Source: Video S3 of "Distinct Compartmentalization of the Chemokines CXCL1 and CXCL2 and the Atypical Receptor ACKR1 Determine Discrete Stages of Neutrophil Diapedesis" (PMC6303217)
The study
The authors use confocal intravital microscopy of the cremaster muscle in living, anaesthetised mice to study how neutrophils interact with the walls of inflamed venules, and test what the chemokines CXCL1 and CXCL2 do in it.

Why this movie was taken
It is the TNF-stimulated example without chemokine blockade (the video legend does not say whether a control antibody was given). The mouse is Lyz2-EGFP-ki;Acta2-RFPcherry-Tg: neutrophils are green (GFP), pericytes red (RFP), and endothelial cell (EC) junctions blue (Alexa Fluor 647 anti-CD31, injected locally). The views are 3D reconstructions of a postcapillary venule. One neutrophil is isolated with a computed isosurface and shown at high magnification. The same cell is shown in two sequences: the first focuses on neutrophils and ECs, the second shows only neutrophils and pericytes, without blue. The response was captured over 46 min; in this study, z stacks were taken every 30 or 60 s, with imaging from about 2 h after TNF. No scale is given for the movie.

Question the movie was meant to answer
How does a single neutrophil behave over time relative to the EC junctions and the pericytes of a TNF-stimulated venule?

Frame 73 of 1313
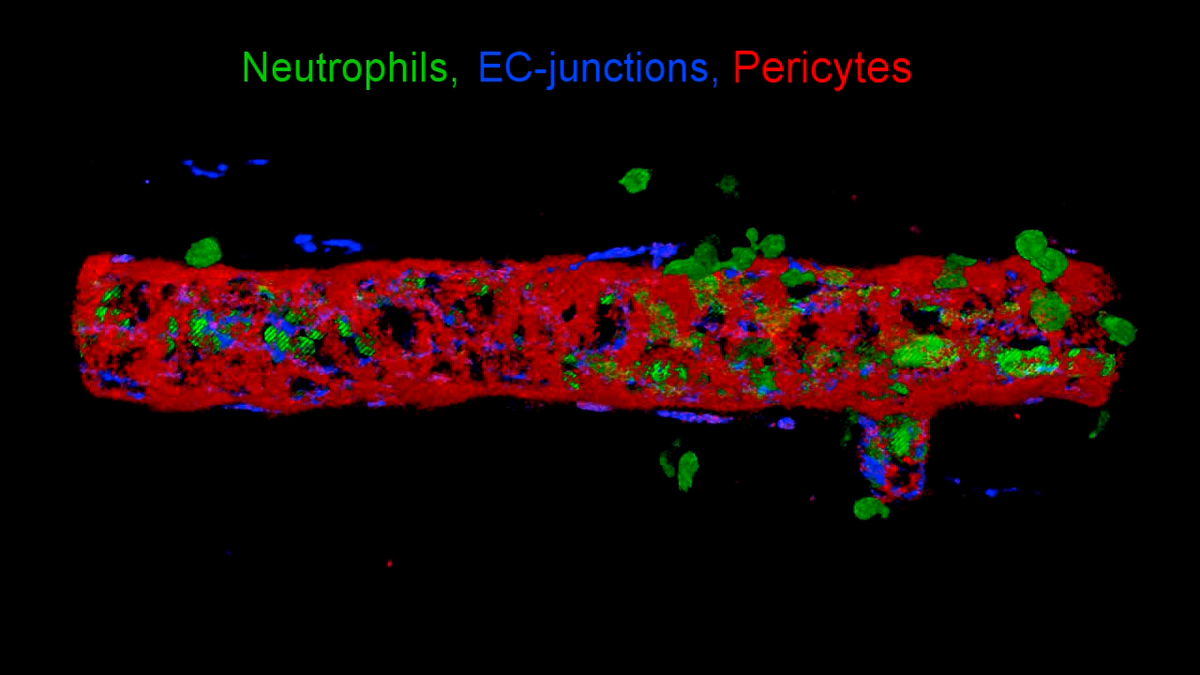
A postcapillary venule, the main exit for neutrophils into inflamed muscle, is already recruiting them. Its inner wall is an endothelial tube sealed by CD31-bearing junctions; around this lies a pericyte sheath, marked by Acta2-RFP, and a basement membrane that is not labelled here. In other work, TNF makes endothelium display selectins, ICAM-1 and chemokines, so neutrophils roll, arrest, crawl on the lumen, squeeze mostly between ECs, then crawl along pericytes and leave through gaps between them. The study asks how CXCL1 and CXCL2 guide these steps; this venule, without chemokine blockade, should show the sequence in one cell.

Lyz2-GFP neutrophils show through openings in the pericyte sheath and overlap its signal, so many are inside the vessel or within its wall, though this outside view cannot separate the two. The fine, regular striping of these deep cells is probably a rendering effect, not movement. Other neutrophils lie against the outer face of the sheath, including an irregular, lobed cluster, and a few sit free in the tissue, so some have probably already crossed both layers. More GFP shows near the side branch, but the sheath hides most of the lumen, so this view cannot tell whether recruitment is uneven. A single frame cannot show which way any cell is moving.

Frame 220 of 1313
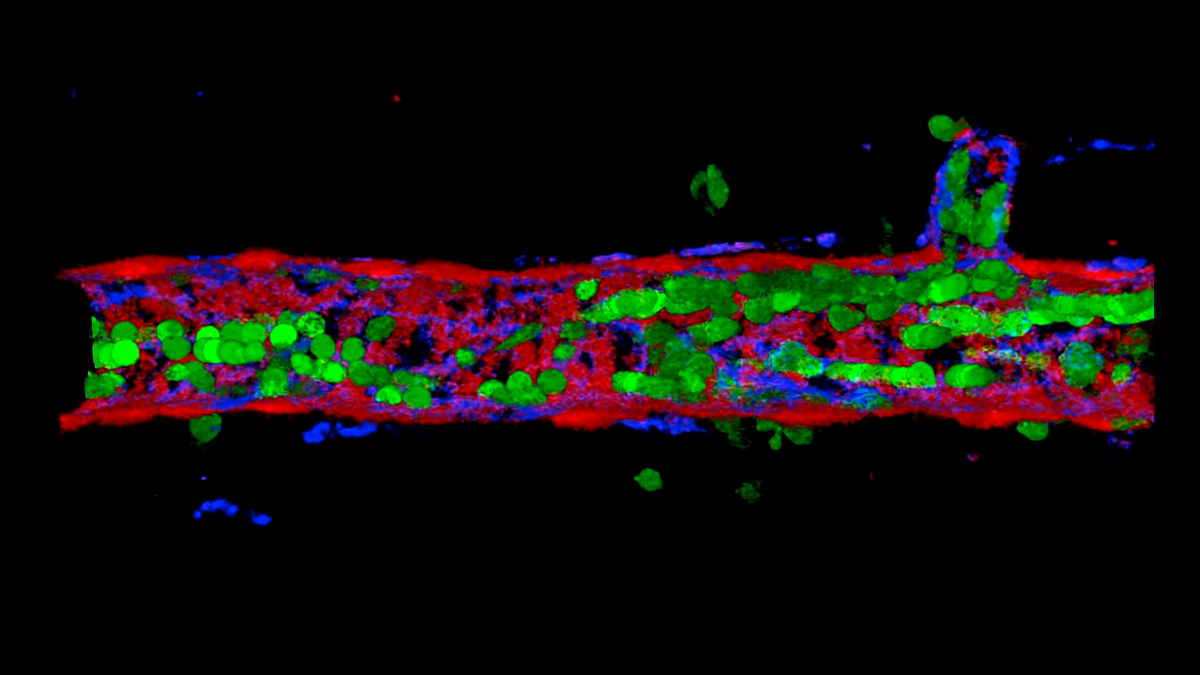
Neutrophils line the luminal face of this inflamed venule in large numbers, in both halves of the vessel, which the outside view hid. The reconstruction has been turned to look into an open half-vessel. The tissue neutrophils and side branch keep their arrangement, mirrored, so this is probably the same time point and no migration has been shown. The CD31 patches outside the vessel have changed margin with the turn, which gives a way to recognise lumen and tissue views later.

Toward the end away from the side branch, the neutrophils are mostly round and separate or touching. Near the branch, many form long rows along the vessel axis and some enter the branch. Arrest on TNF-activated endothelium, through integrins binding ICAM-1, probably holds many of them. In some rows, though, equal round outlines overlap like a stack of coins, as a single rolling cell caught in successive optical slices would, so not every outline need be a separate arrested cell. A few are partly overlaid by CD31 or pericyte signal, so they may already be within the wall.

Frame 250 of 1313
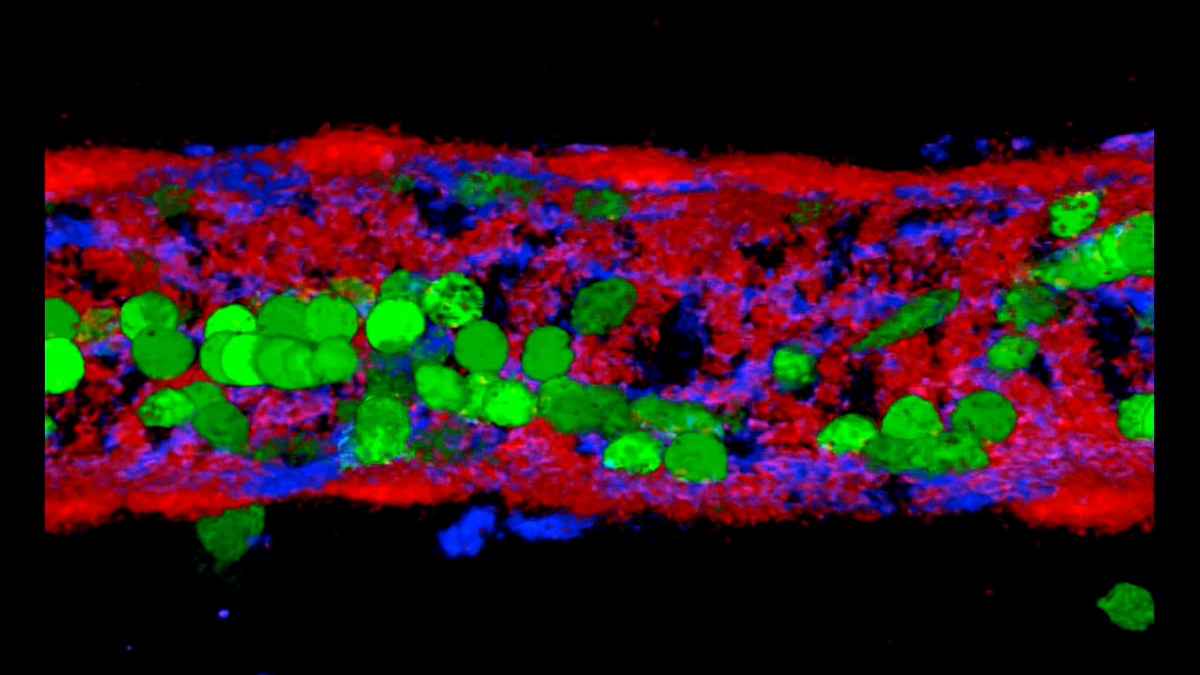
The neutrophils do not move in this interval: each cell keeps its neighbours and shape as the view closes in on the vessel half away from the side branch, so this is probably still one time point.

Closer up, the cells appear to be at different depths. Many are smooth, round and unobscured, which fits arrest on the luminal endothelium before strong polarisation, although an elongated cell seen end-on would also look round. Others are dimmer and speckled with CD31 or pericyte signal, so they may be partly within or beneath the endothelium; overlap in this projection cannot prove it. One spindle-shaped neutrophil lies oblique to the vessel axis, a shape consistent with crawling, but its direction is unknown.

The pericyte sheath has dark openings, some crossed or bordered by CD31 signal. In other work, such gaps serve as exits once neutrophils have passed the endothelium; no cell is seen using one here.

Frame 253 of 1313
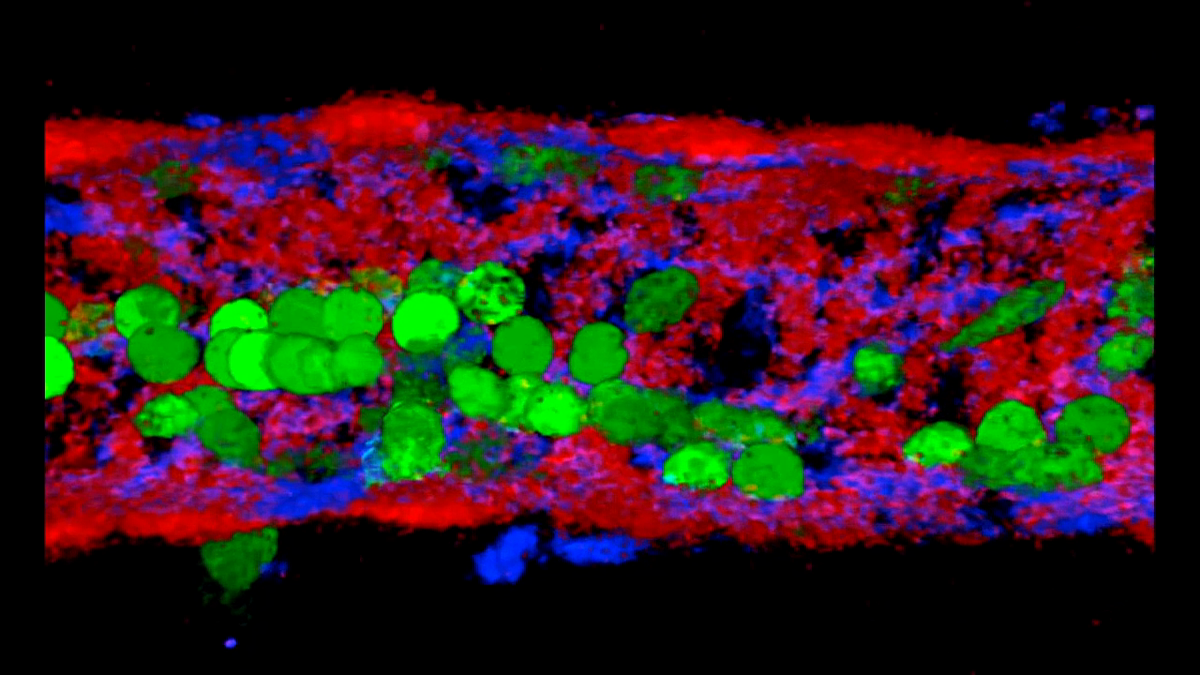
The neutrophils again show no movement: every cell keeps its shape and its neighbours while the view continues to close in, so this still looks like a single time point. The spindle-shaped cell keeps its orientation, and the nearby opening in the pericyte sheath keeps its outline, so there is no evidence yet of crawling, endothelial crossing or pericyte gap opening.

The enlargement does make one contact easier to see. A small, round neutrophil between the large sheath opening and the spindle-shaped cell has CD31 signal along parts of its edge, whereas many of its neighbours have clean outlines. It may be pressed against an endothelial junction or partly sunk into the endothelium, where CD31 contacts help neutrophils cross in other work. Signal lying in front of or behind the cell could look the same, so only later time points can show whether it is crossing.

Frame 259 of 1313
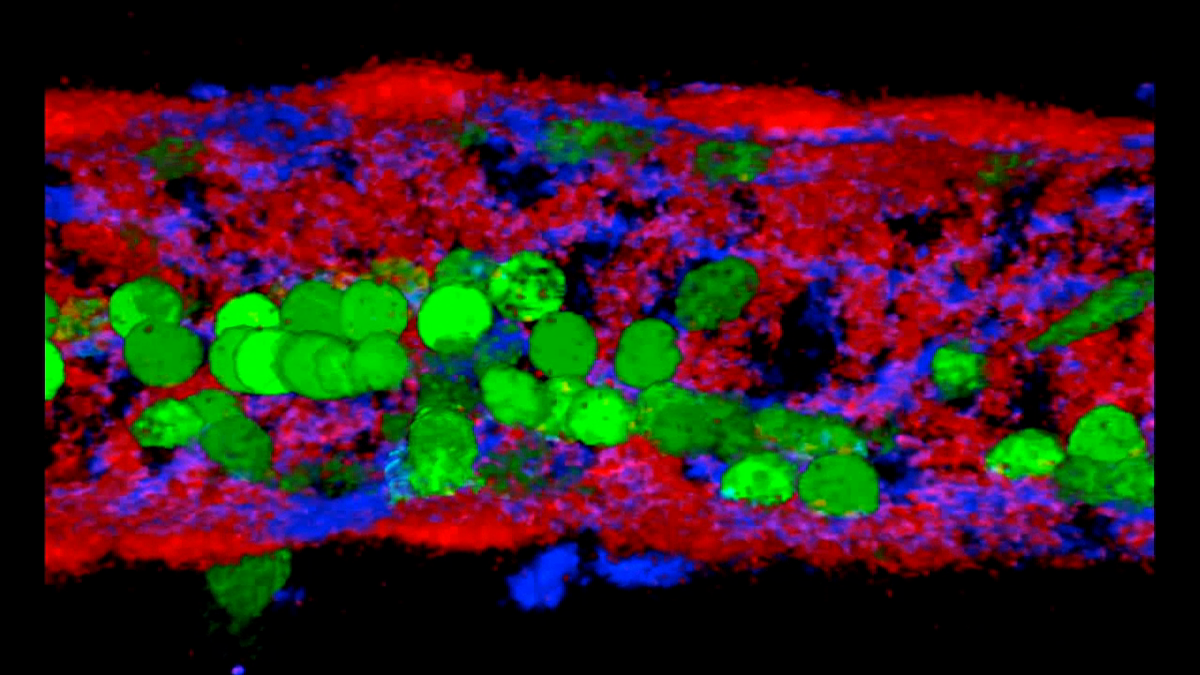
The neutrophils have not moved or changed shape: the whole wall enlarges together, with cells, sheath openings and CD31 patches keeping their arrangement, so this is still probably one time point. The small round neutrophil keeps CD31 signal along the same part of its edge, which adds no evidence that it is crossing.

The closer view shows two other neutrophils at possible wall contacts. One, near the vessel margin, has fine CD31-bearing strands overlapping its side, so it may be touching or partly under endothelium, though overlap in depth could look the same. Another lies against the outer face of the pericyte sheath and tapers into the tissue, with faint GFP beyond its tip. That shape would suit a cell that has breached the wall and is probably polarised, but a still view cannot show whether it is leaving or merely resting there.

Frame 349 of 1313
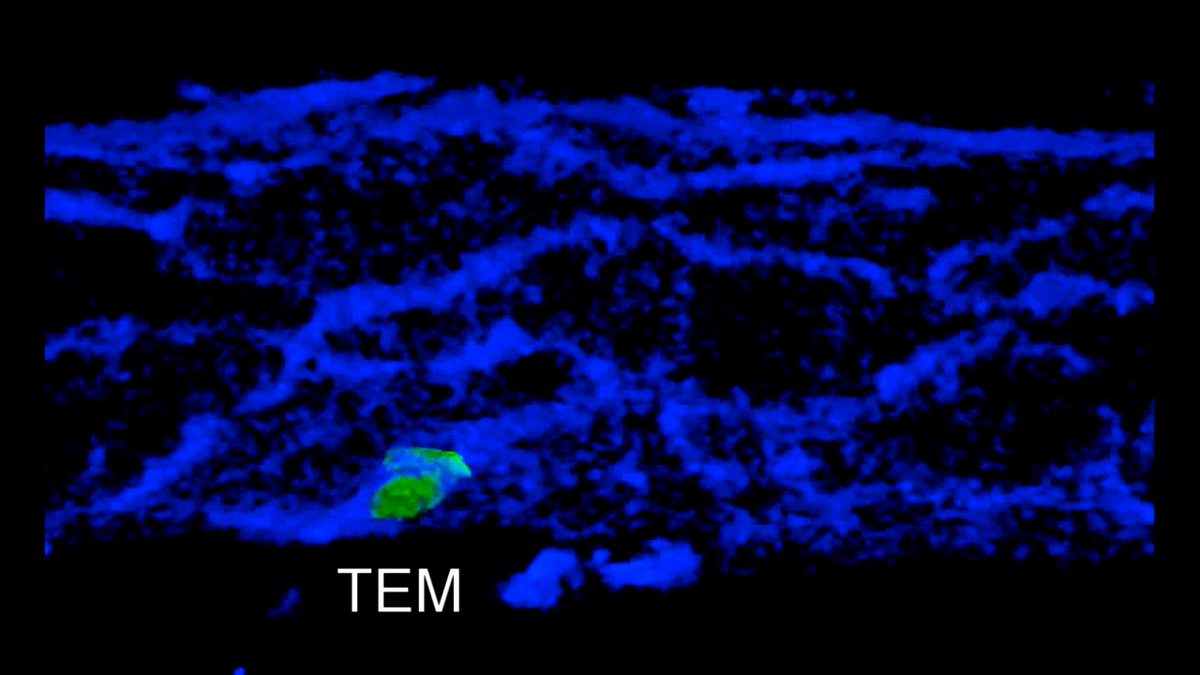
The isolated neutrophil is probably squeezing through an endothelial junction, the step the authors label TEM (transendothelial migration). It is the cell near the vessel margin that had CD31 strands along its side, so that contact now looks like an early stage of crossing, although the overlap alone did not prove it. The pericytes and other neutrophils have been hidden, not lost.

Without them, CD31 outlines endothelial cells elongated along the vessel. The neutrophil first stays oval against the junctional band, then between closely spaced views changes abruptly: its exposed body shrinks, and CD31 signal now runs between a thin cap and a compact lobe. The junctions elsewhere shift only slightly, so time has probably begun to advance and the change is local to this cell.

A cell deforming through a narrow pore, driven by its actin cytoskeleton, would fit. Which part remains luminal is unclear from this view.

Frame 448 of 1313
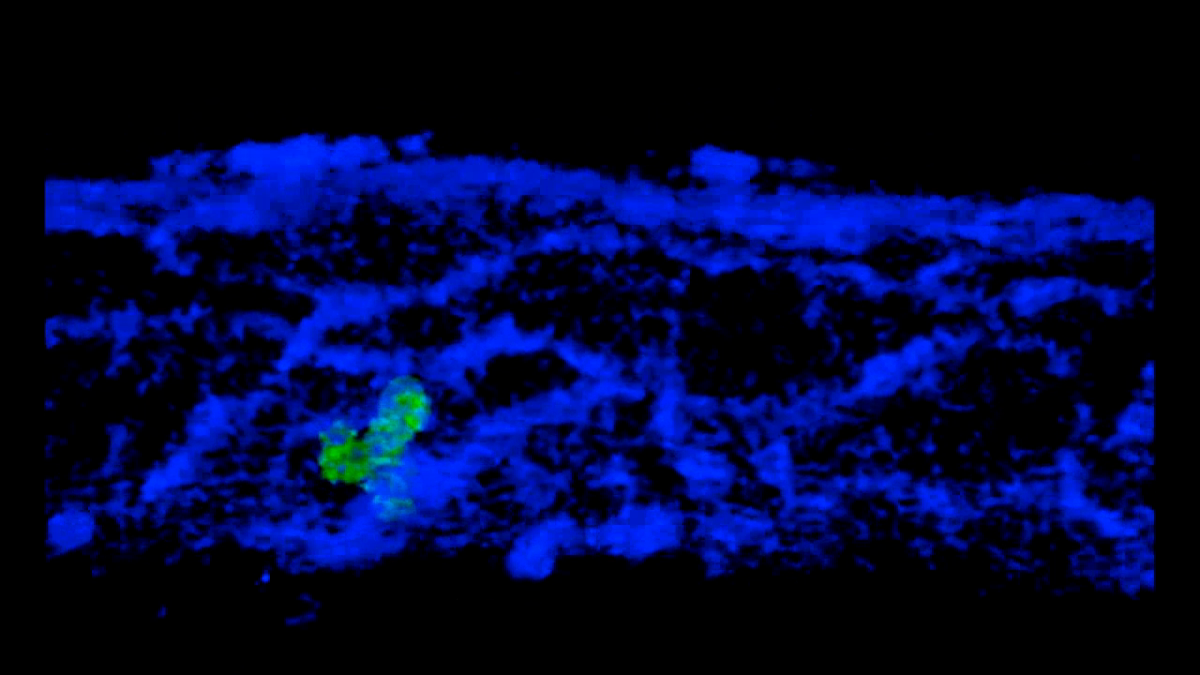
The neutrophil passes most of its body under the endothelium here, and the transfer can be followed across one CD31 band. The view is still the one from the lumen, so GFP in the clear is probably luminal and GFP overlaid by CD31 probably lies beneath. For three time points little changes: the compact lobe stays exposed at the junction and the overlaid cap shrinks, perhaps because a first protrusion retracts or the cell extends along the line of sight. A faint overlaid part then appears on the far side of the band. In the next step it almost triples in area while the exposed lobe roughly halves, and one step later that lobe has gone and the cell has a CD31-overlaid limb reaching away from the vessel margin.

A second exposed lobe remains at the limb's side; it could be a trailing luminal part, or lie under a CD31-poor endothelial cell body. A small leading part followed by the rest is what pulling a stiff nucleus through a narrow pore would give, driven by actin and contraction that are not imaged. The authors' TEM label then fades while the cell holds its shape and only the view tilts. The crossing takes about six time steps. No lasting gap is visible in the nearby junctions.

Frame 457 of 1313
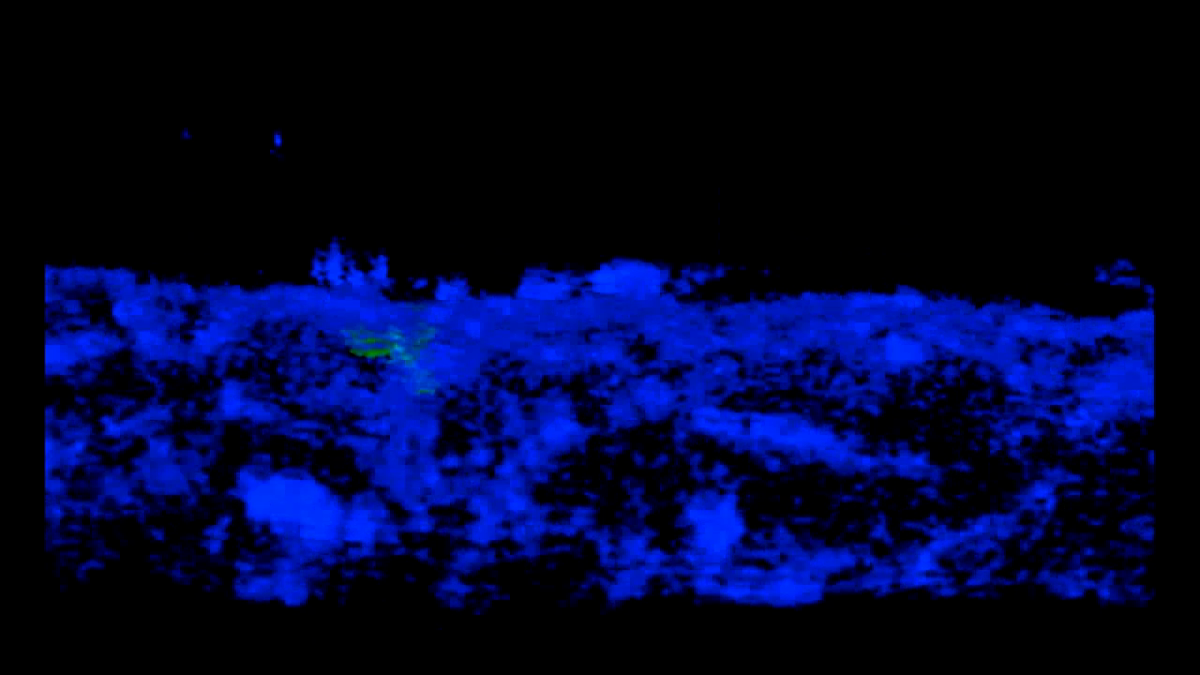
The neutrophil probably does nothing new here. Its limb, lower extension and side lobe keep their arrangement as the vessel turns past edge-on, so the authors seem to be showing one time point from another side. Its GFP dims because CD31-bearing wall now lies across it, not because the cell has left or lost its label.

This oblique angle is not yet a test of the crossing. The near rim of the curved half-vessel, together with the CD31 patches that lie outside it, is swinging across the line of sight, so a veil would be expected whether the cell lies above or beneath the endothelium. Some of the cell could still be luminal. A view squarely from the tissue, with the pericytes hidden, should leave a cell beneath the endothelium unobscured. The CD31 patches and bands also shift with the turn, so they are no evidence of junctions opening or closing.

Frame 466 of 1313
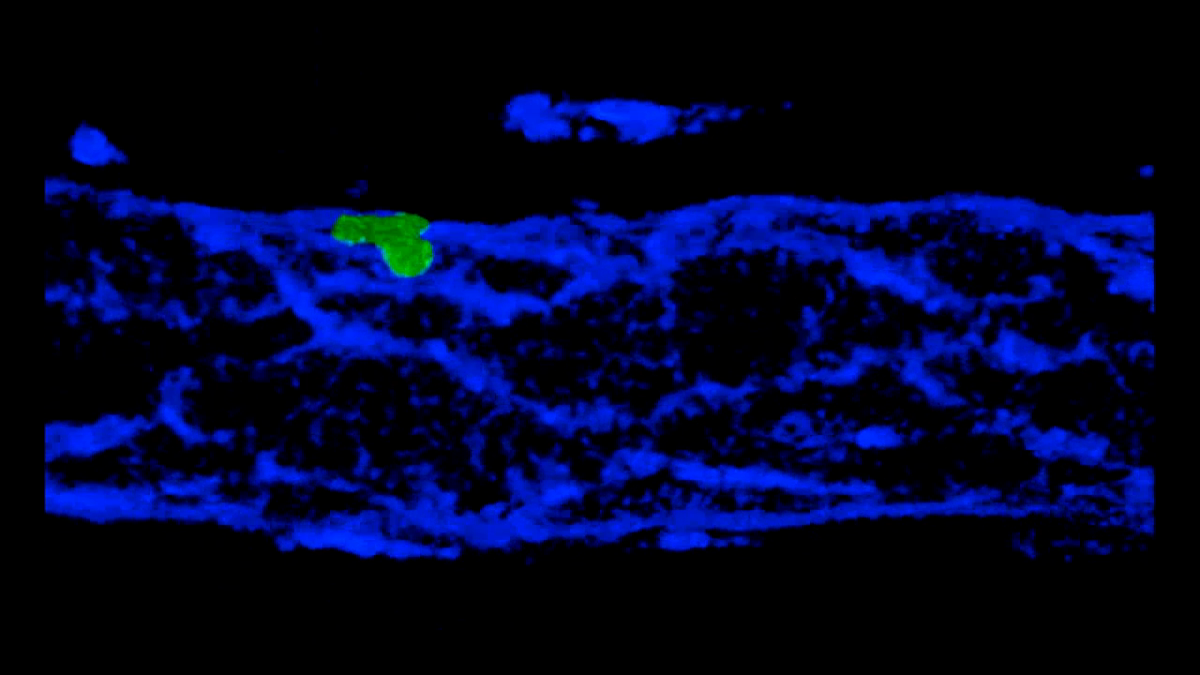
The neutrophil probably lies wholly outside the endothelium now, in the space between the endothelial cells and the pericyte sheath (still hidden here). It is not moving. As the vessel keeps turning, the cell passes over the vessel's margin and comes to rest on the face nearest us, with a limb along the vessel axis and a compact lobe beside it. If this face is the tissue side, the absence of CD31 across the cell means no endothelium lies in front of it.

That settles most of last note's doubt: the veil was probably a nearer part of the curved wall, so my reading that the cell had nearly or fully crossed is strengthened, provided the earlier view was from the lumen.

The endothelial cells show continuous CD31 outlines beside the neutrophil, with no obvious open hole, although the cell hides the junction directly beneath it. In other work, endothelial junctions reseal soon after a neutrophil passes; resealing itself is not visible here.

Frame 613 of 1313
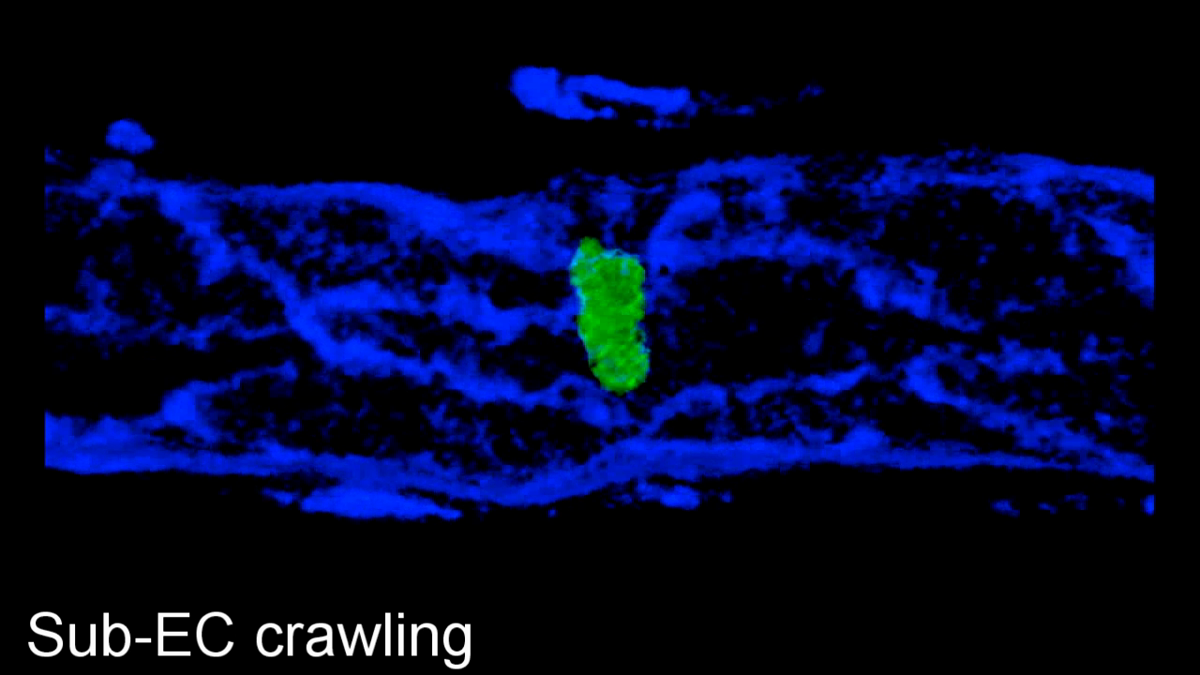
The neutrophil is now crawling in the narrow space between endothelium and pericytes, the step the authors label sub-EC crawling. It does not travel steadily: it advances along the vessel by about a cell length, returns almost to its starting place with two broad lobes, then advances again, pauses while changing shape, and moves further on. It ends elongated around the vessel, nearly perpendicular to its axis. The endothelial junction pattern stays largely in place, so this is the cell's own movement.

Its body remains mostly uncovered by CD31, with only thin signal along its edges, which fits close contact with the endothelium's outer face and supports my reading that it has crossed. The CD31 network it leaves behind shows no obvious lasting hole.

Reversing and extending new fronts suggests a search. In other work, neutrophils here crawl on pericyte processes using ICAM-1 and integrins; chemokine held on pericytes, perhaps CXCL1, could sustain this. With pericytes hidden, neither the track nor an exit gap can be checked.

